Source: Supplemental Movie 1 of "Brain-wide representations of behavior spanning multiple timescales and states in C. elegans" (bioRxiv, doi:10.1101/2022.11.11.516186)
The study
The authors record calcium activity from neurons across the head of freely moving, one-day-old adult C. elegans while filming behaviour, and model how each neuron's activity relates to velocity, head curvature and feeding.

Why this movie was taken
It is an example of baseline recording conditions, with no stimulus. One worm, under a coverslip on a thin agar pad with sparse bacterial food (OP50), is filmed in near-infrared (850 nm) brightfield through a 10x objective. The strain carries a pan-neuronal nuclear calcium sensor (probably SWF415, GCaMP7f plus mNeptune2.5), but no fluorescence is shown. A motorised stage keeps the head centred, so the background shifts as the worm moves. Blue, orange and green dots are live tracking targets: nose, metacorpus and grinder of the pharynx (colour order inferred from position). The black line is a spline fitted to the body centreline. Printed text gives time, signed velocity (mm/s; positive is forward), head curvature (rad) and feeding (pharyngeal pumping) rate (pumps/s). Two-minute excerpt, 0 to 119.8 s; no scale bar.

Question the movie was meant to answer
How do the worm's locomotion, head bending and feeding rate vary over time under baseline conditions, and how well do the tracking points and centreline follow the animal?

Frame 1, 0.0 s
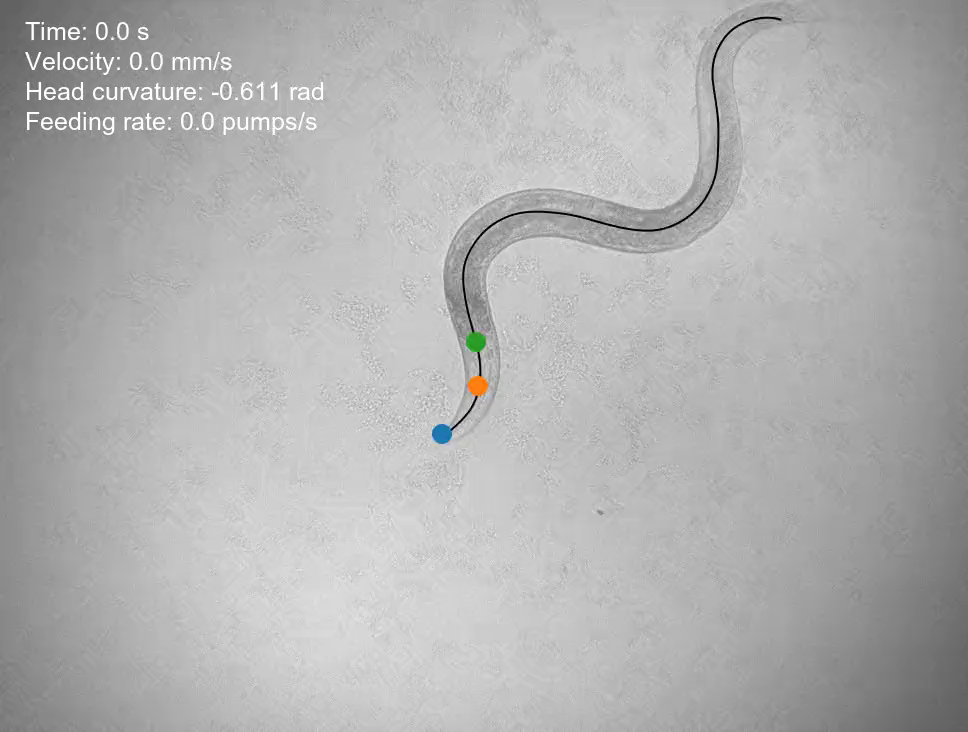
The animal is an adult C. elegans lying on its side, so its body waves bend it dorsally and ventrally. Body-wall muscles on opposite sides contract alternately under motor neuron control, and the worm crawls by passing these bends along its body. From other work, command interneurons bias this circuit toward forward or reverse movement, while head motor neurons bend the head more independently. Feeding uses a separate muscular pump, the pharynx: its contractions draw in bacteria, and the grinder crushes them before they enter the intestine. The experiment asks how activity across the head's neurons maps onto these behaviours; here only the behaviour is visible.

The worm holds alternating bends from head to tail, a normal crawling posture, with its head flexed (-0.611 rad) among patchy bacteria. The paler pharyngeal region gives way behind the grinder to the darker, granule-rich intestine. Velocity and pumping both read zero, which could mean a pause without feeding, but these may be start-of-trace values, and one frame cannot show motion. The tracked points follow the nose-to-grinder order, sitting slightly toward the concave side of the head; the centreline follows the trunk well but stops short of the thin tail tip.

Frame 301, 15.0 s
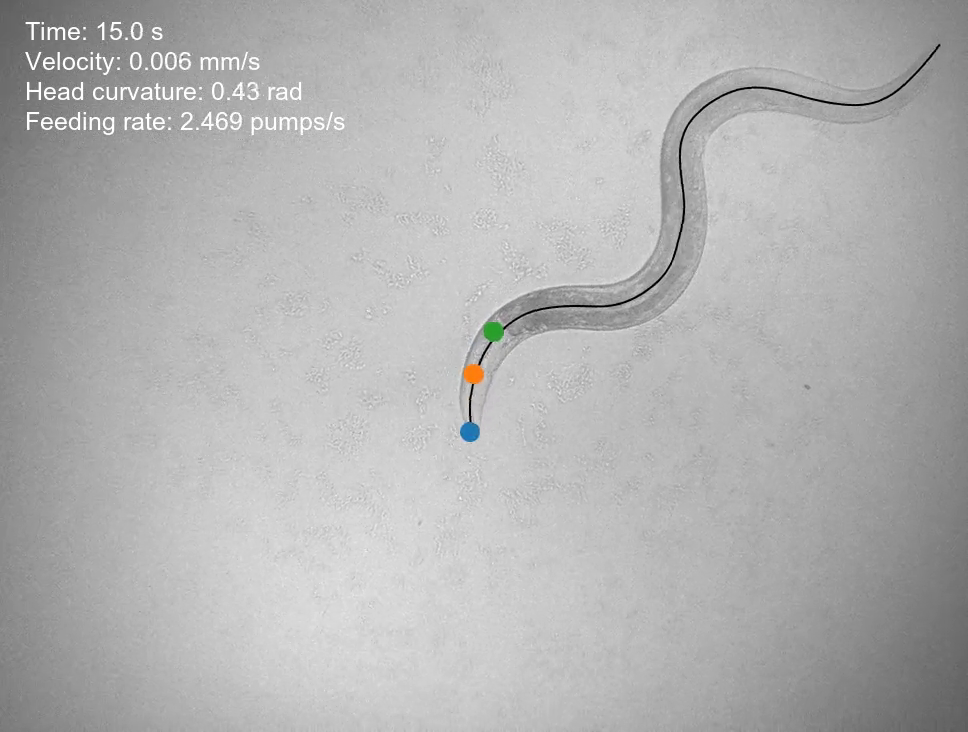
The worm spends these 15 s probing locally rather than travelling, making a stop-start advance, a reversal and a partial re-advance. Its head and grinder move forward past the surrounding bacteria, pausing from 4.4 to 5.0 s and halting by 8.8 s. It then backs from 9.0 to 11.4 s, at up to -0.159 mm/s (10.4 s). By 12.4 s the trunk has slid back along its own track into an earlier posture, so the body wave has run tail to head. From other work, AVA interneurons drive such reversals through A-type motor neurons, while AVB and B-type neurons support forward crawling; here that switch is inferred. By 15.0 s the animal has re-advanced but nearly stalled, with its head bent to the opposite side (0.43 rad).

Pumping continues throughout, falling from 3.2 pumps/s near 5 s to 1.2 at 9.8 s and then recovering to 2.5. The readings look like counts in a window of about 4 s; the blank first 2 s suggest that it is centred, which also explains the initial zero. The fall is under way by 6.4 s, when such a window still ends before the reversal, so backing probably did not start it. Pharyngeal points track well; the spline misses the tail at 7.6 and 10.0 s.

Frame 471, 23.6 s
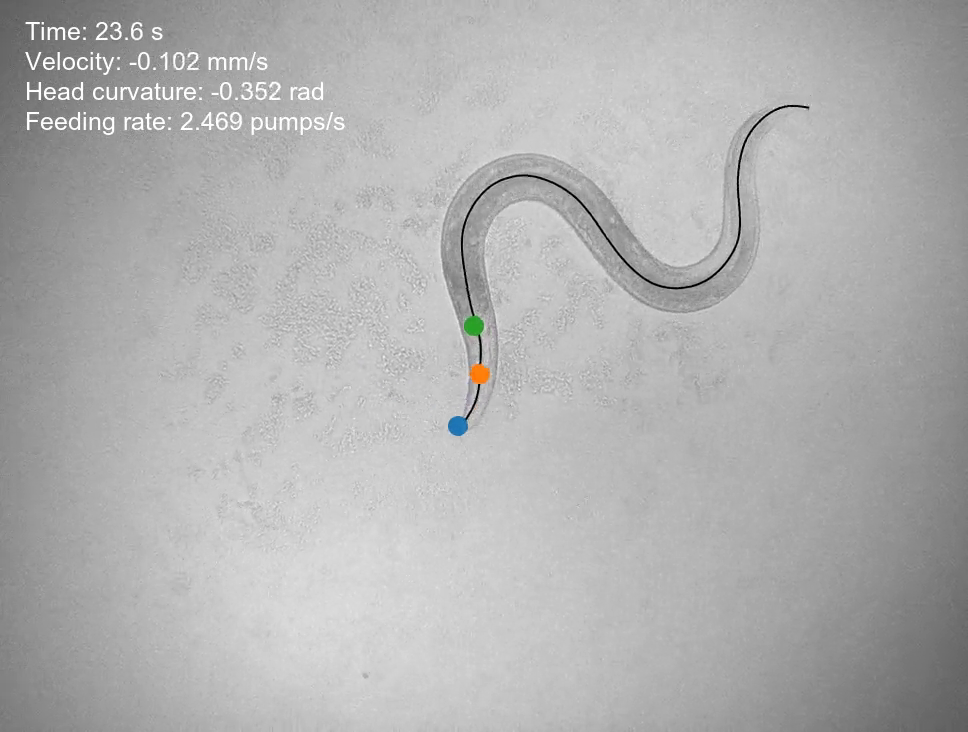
The worm now commits to a sustained reversal. From 15.6 s velocity stays negative at every reading, strongest at -0.156 mm/s (19.6 s) and easing to -0.05 mm/s at 21.2 s without stopping. The bacteria and debris shift nose-ward relative to the animal as it backs about 0.8 mm along its track, most of a body length. Bends form at the tail and run toward the head. The anterior body returns to a similar phase about every 4 s, suggesting nearly two wave cycles. This fits prolonged drive from AVA onto A-type motor neurons, though neither is visible. No escape-like turn has ended it, and no stimulus was given, so it is probably spontaneous.

The head is not simply passive: the anterior trunk is posed much alike at 19.2 and 23.6 s, yet the nose flexes oppositely (0.248, then -0.352 rad), consistent with separate control by head motor neurons.

Pumping holds at 2.5 to 3.0 pumps/s, so reversing does not by itself suppress feeding, and the earlier dip was not a general feature of backing. Pharyngeal points track well; the tail briefly leaves the field near 17.8 s.

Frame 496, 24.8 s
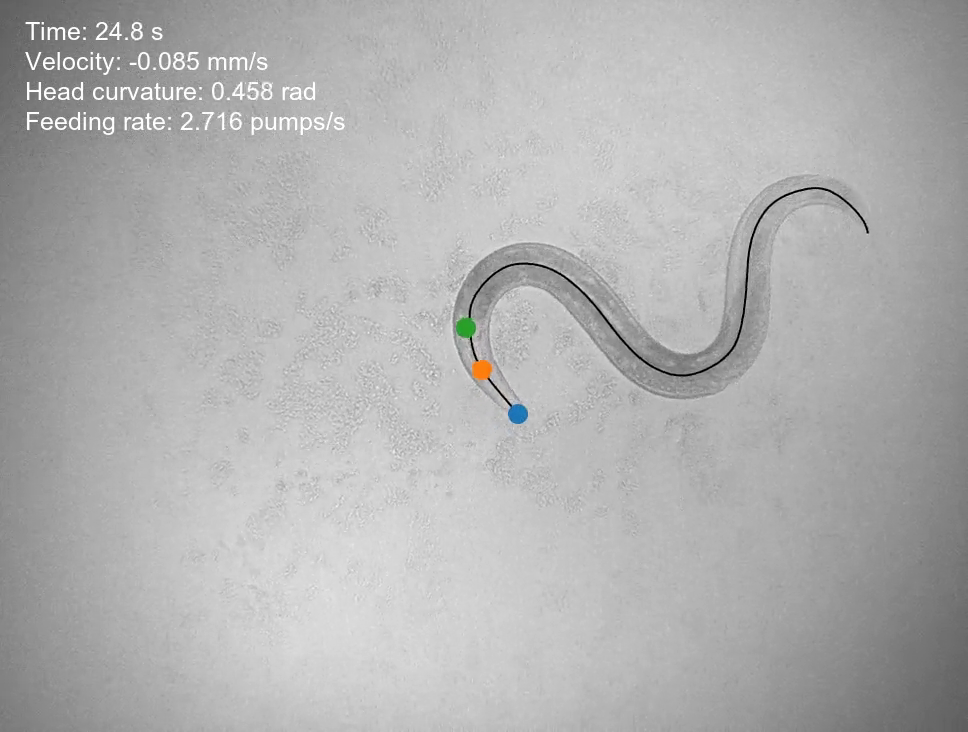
The worm keeps reversing while its head sweeps across to the opposite side, the curvature reading going from -0.352 to 0.458 rad in 1.2 s, fastest between 24.0 and 24.4 s. Its trunk slides back along its own track: the body bends stay nearly fixed relative to the bacteria, so they run headward along the animal, while the tail curls into a new bend behind. The anterior bend has now reached the grinder, and the head folds toward its concave side.

Part of this swing is therefore probably the reversal wave arriving at the neck, with head motor neurons (SMD and RMD are candidates) adding to it; posture alone cannot separate the two. It could also be the start of a turn, but the head has not coiled and velocity is still negative. Backing slows modestly, to -0.073 mm/s, then partly recovers.

Feeding is effectively steady: 2.469 and 2.716 pumps/s differ by about one pump in the estimated 4 s window.

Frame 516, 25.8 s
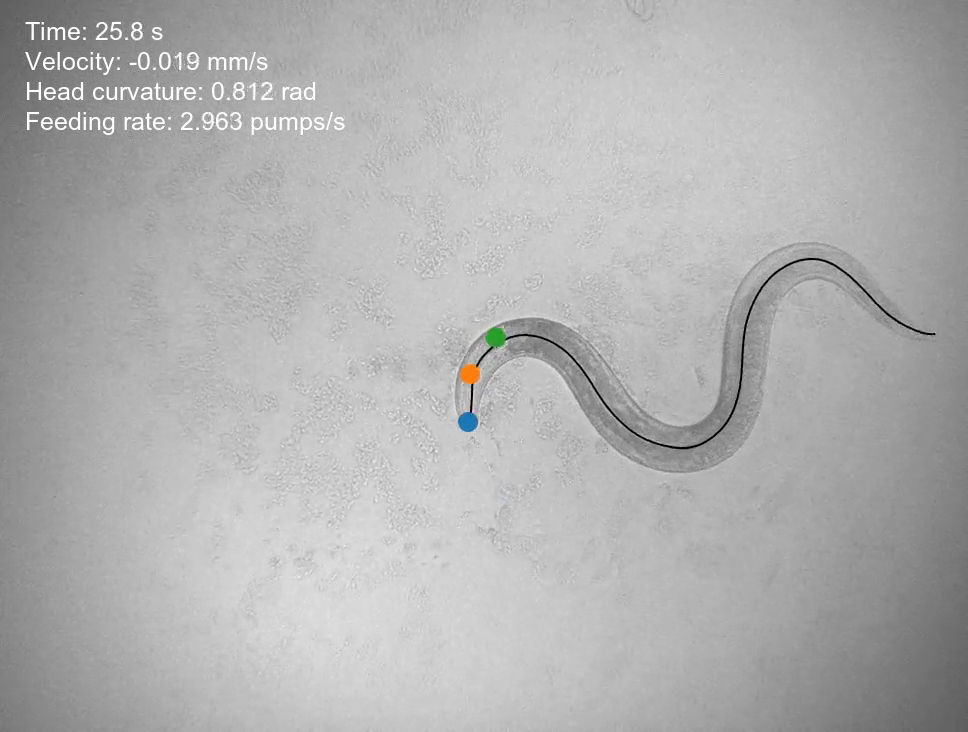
The worm completes another stretch of backing, then nearly stalls. Velocity strengthens to -0.104 mm/s at 25.4 s and falls to -0.019 mm/s by 25.8 s. Body bends hold their place against the bacteria while the animal slides tailward through them, and the tail tip begins to flatten into a new opposite bend.

The neck is drawn back around the anterior bend, so the bend now lies within the pharyngeal region and head curvature climbs to 0.812 rad. The nose retraces ground the neck just occupied instead of swinging further inward. This favours the headward-travelling wave over a new turn as the main source of this rise, although head muscles must still contract to hold the bend.

The slowing could mean AVA drive is fading before a switch to forward crawling, or only a pause; no advance has begun. Feeding continues, and the rise to 2.963 pumps/s is again about one pump in the estimated window.

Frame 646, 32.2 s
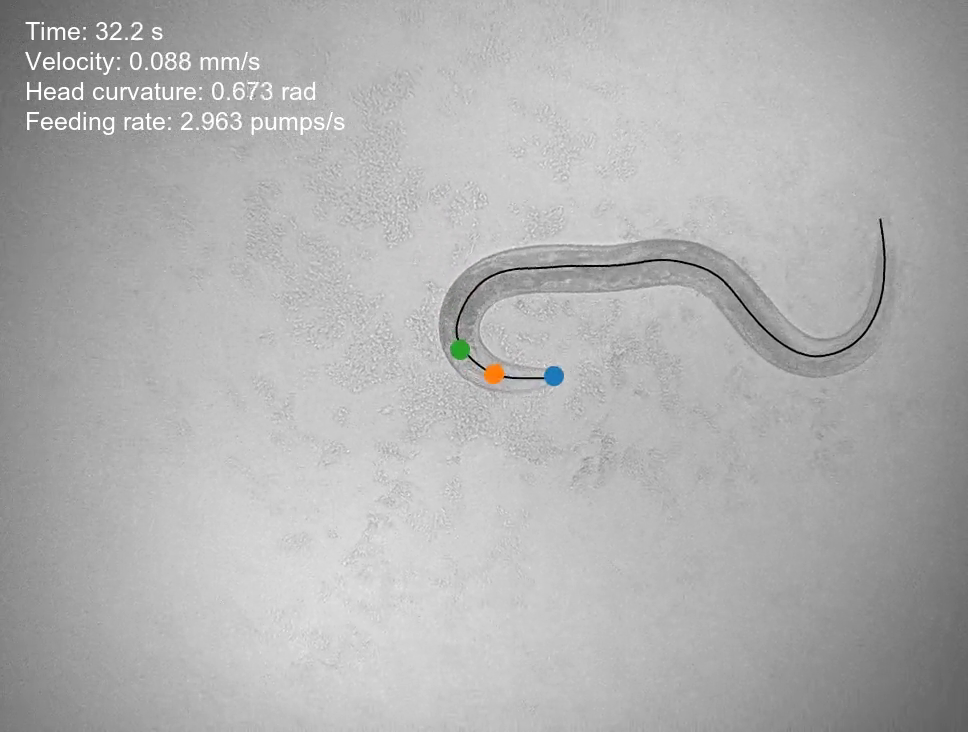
The worm switches from backing to forward crawling, then bends into a deep hook. Between 25.8 and 26.8 s its head flips to the opposite side (0.812 to -0.75 rad) while the trunk barely advances, so head muscles make most of this swing and may inflate the 0.1 mm/s reading. The worm nearly stalls by 29.0 s (0.008 mm/s), then accelerates to 0.088 mm/s. The new neck bend shifts back behind the grinder, as expected of a head-to-tail forward wave and probably reflecting AVB and B-type drive replacing AVA.

From 30.0 s the head flexes strongly again, to 1.031 rad at 31.2 s. The animal then feeds its body into that bend, so by 32.2 s the nose points back alongside the trunk. Head curvature drops to 0.673 rad because the bend has moved behind the head, not because the turn has relaxed. This hook approaches an omega turn, but the head does not touch the body. SMD and RIV neurons are candidates. A faint notch in the trunk outline just behind mid-body, facing the inner side of the hook, may be the vulva; if so, the hook is ventral.

Pumping stays at 2.5 to 3.0 pumps/s, so feeding persists through the switch.

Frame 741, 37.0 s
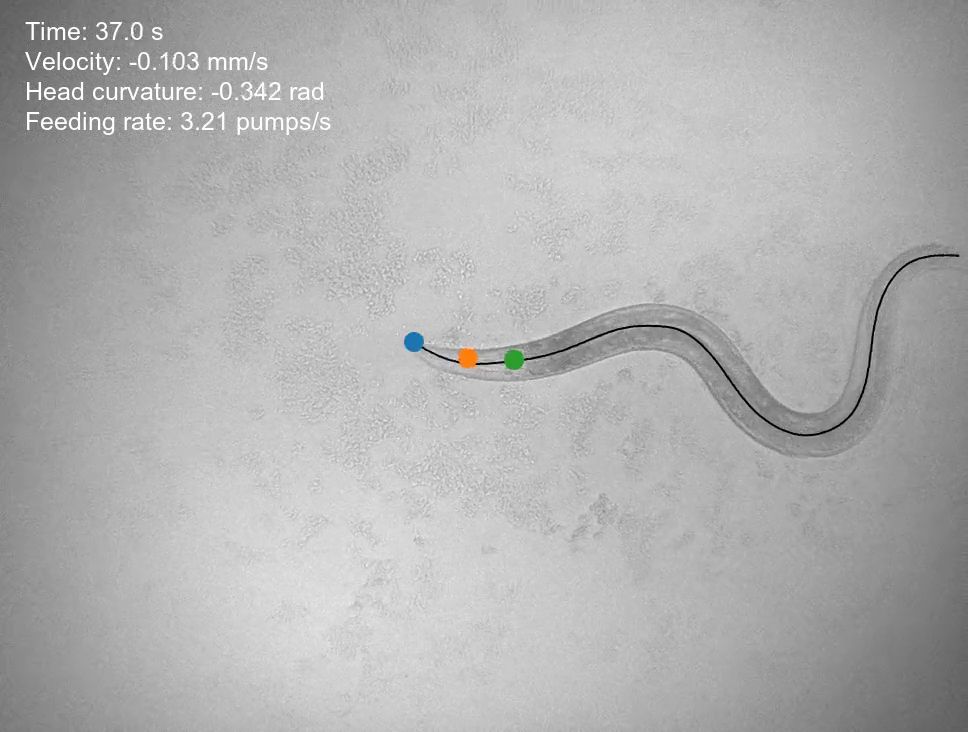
The worm abandons its turn and backs out of it. Forward crawling fades first, with velocity falling to 0.002 mm/s by 33.8 s. The deep bend has moved farther behind the grinder, and the head flexes to the opposite side (-0.476 rad), as the next half-cycle of a forward wave would do. Reversal then begins, reaching -0.125 mm/s at 35.2 s. The bend stays nearly fixed against the bacteria while the neck, then the head, is drawn back through it. By 37.0 s the nose lies within half a head length of where the grinder was 0.8 s before, so withdrawal explains much of the swing from 0.675 to -0.342 rad, with an opposite bend arriving from behind.

The hook is therefore undone without completing a turn. A switch from AVB back to AVA drive is probable but unseen. Pumping persists at 2.7 to 3.2 pumps/s, again uncoupled from direction. The tail reaches the field edge, making the spline's end unreliable.

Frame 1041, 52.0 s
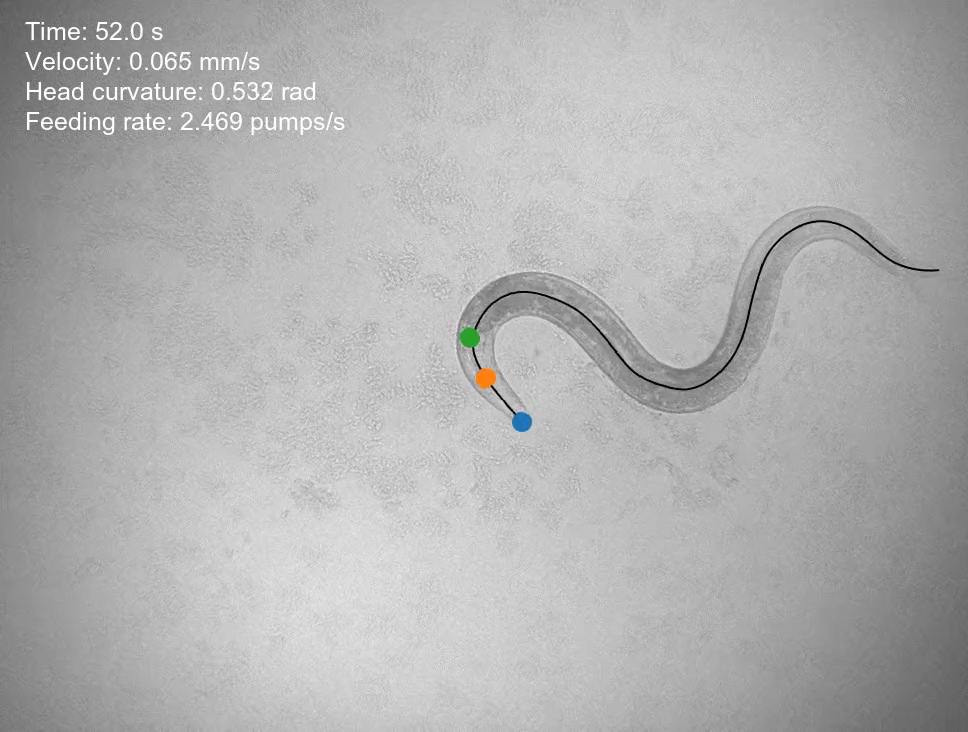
The worm keeps searching locally, trying one side, withdrawing, then trying the other. Its reversal stalls by 39.4 s. Its head then flexes within about a second to its most extreme bend so far (-1.327 rad at 40.6 s), eases, and tightens again (-1.057 rad at 42.0 s) as the worm crawls slowly into it. This bend passes behind the grinder by 44.4 s, as a head-to-tail wave should. From 47.0 to 50.4 s the worm backs out, at up to -0.117 mm/s. The head then flexes hard to the opposite side (1.216 rad at 51.2 s) as advance resumes, and by 52.0 s the anterior body is hooked that way. The mid-body bend stays fixed against the substrate through 49.6 s as the trunk slides along its track in both directions.

These flips imply repeated AVA/AVB switching, though neither is visible. In other work, RIV and SMDV are more active in ventral than dorsal turns (PMC11326294); since these hooks fall on opposite sides, those neurons alone cannot explain both, and dorsal SMD probably contributes. Low speed and frequent reversals resemble dwelling on food, though the excerpt is too short to assign that state.

Pumping slows from 3.21 to 1.975 pumps/s, about five fewer pumps in the estimated window, then partly recovers during backing. Direction alone does not predict it. The spline follows even the tight hooks.

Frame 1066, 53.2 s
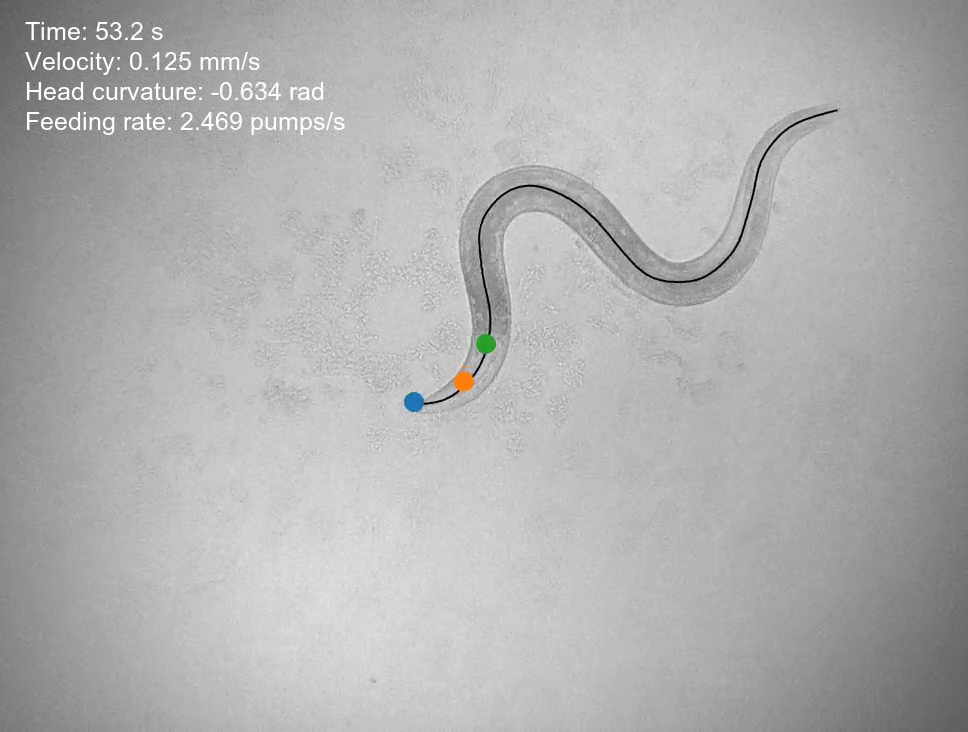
The worm drives forward out of its hook by starting the next half-cycle of its crawling wave at the head. The nose flips first: curvature barely changes until 52.2 s, jumps from 0.511 to -0.175 rad by 52.4 s, then deepens more slowly to -0.634 rad. The neck and grinder move out through the old bend, which stays nearly fixed against the bacteria as the trunk follows, so it now lies well behind the pharynx while an opposite bend forms in the head.

The fast phase probably reflects antagonistic head motor neurons (SMD and RMD are candidates) swapping which side's muscles contract. From other work, B-type neurons sense the bend ahead of them and pass it tailward, which would fit this sequence. Velocity peaks near 0.155 mm/s around the flip, perhaps inflated by head motion, but the grinder's continued progress and 0.125 mm/s at the end confirm a real advance.

The pumping reading stays at 2.469 pumps/s, so neither the flip nor the speeding up detectably altered feeding.

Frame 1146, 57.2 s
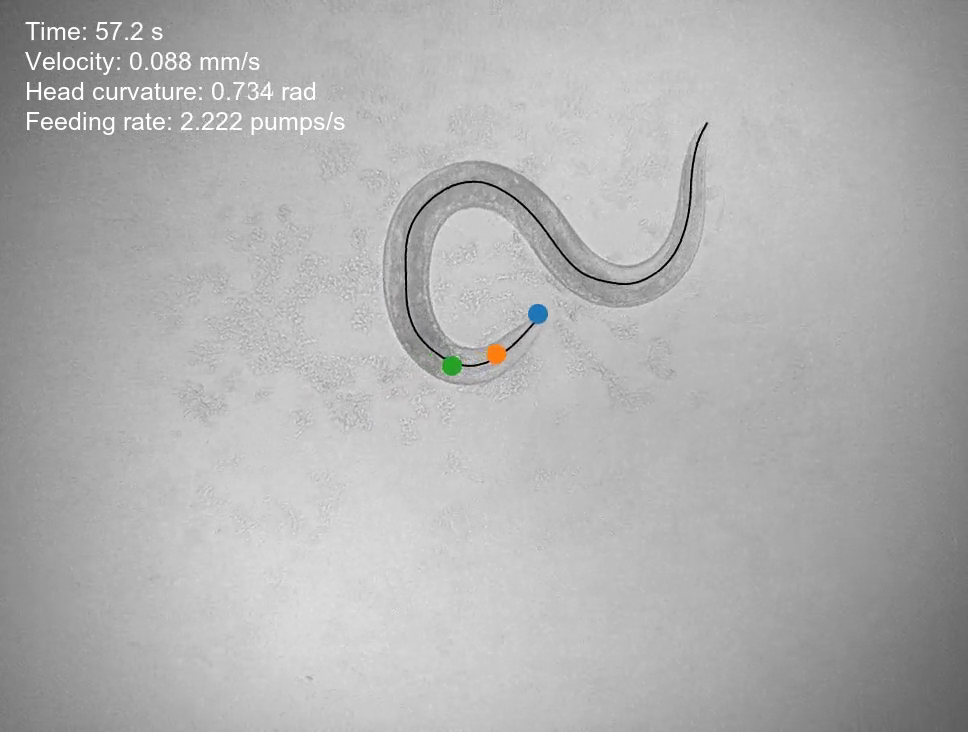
The worm abandons its advance, backs up briefly, then turns hard toward the side it had just left. It stalls by 54.6 s (-0.002 mm/s), with the bend now at and behind the grinder and the head nearly straight. Against the bacteria, the grinder then retreats close to its 53.2 s position, so the reversal (54.6 to 55.8 s, peaking at -0.114 mm/s) is real. The bend returning into the head probably explains why curvature deepens to about -0.74 rad by 55.6 s. The advance in the last note was therefore short-lived.

As the reversal ends, the nose sweeps across to the opposite side in about 0.8 s (-0.74 to 0.91 rad, 55.6 to 56.4 s), reaching 0.992 rad by 56.6 s. The flip begins at the nose while the trunk is almost still, so head muscles make it. As crawling resumes, the neck follows, and head and anterior trunk form one continuous curve, with the nose aimed at mid-body but not touching. The drop to 0.734 rad reflects the bend moving behind the head. From other work, SMD and RIV control such post-reversal turns (PMC11326294); they are candidates here.

The pumping dip to 1.975 pumps/s is only about two pumps per window, so feeding continues.

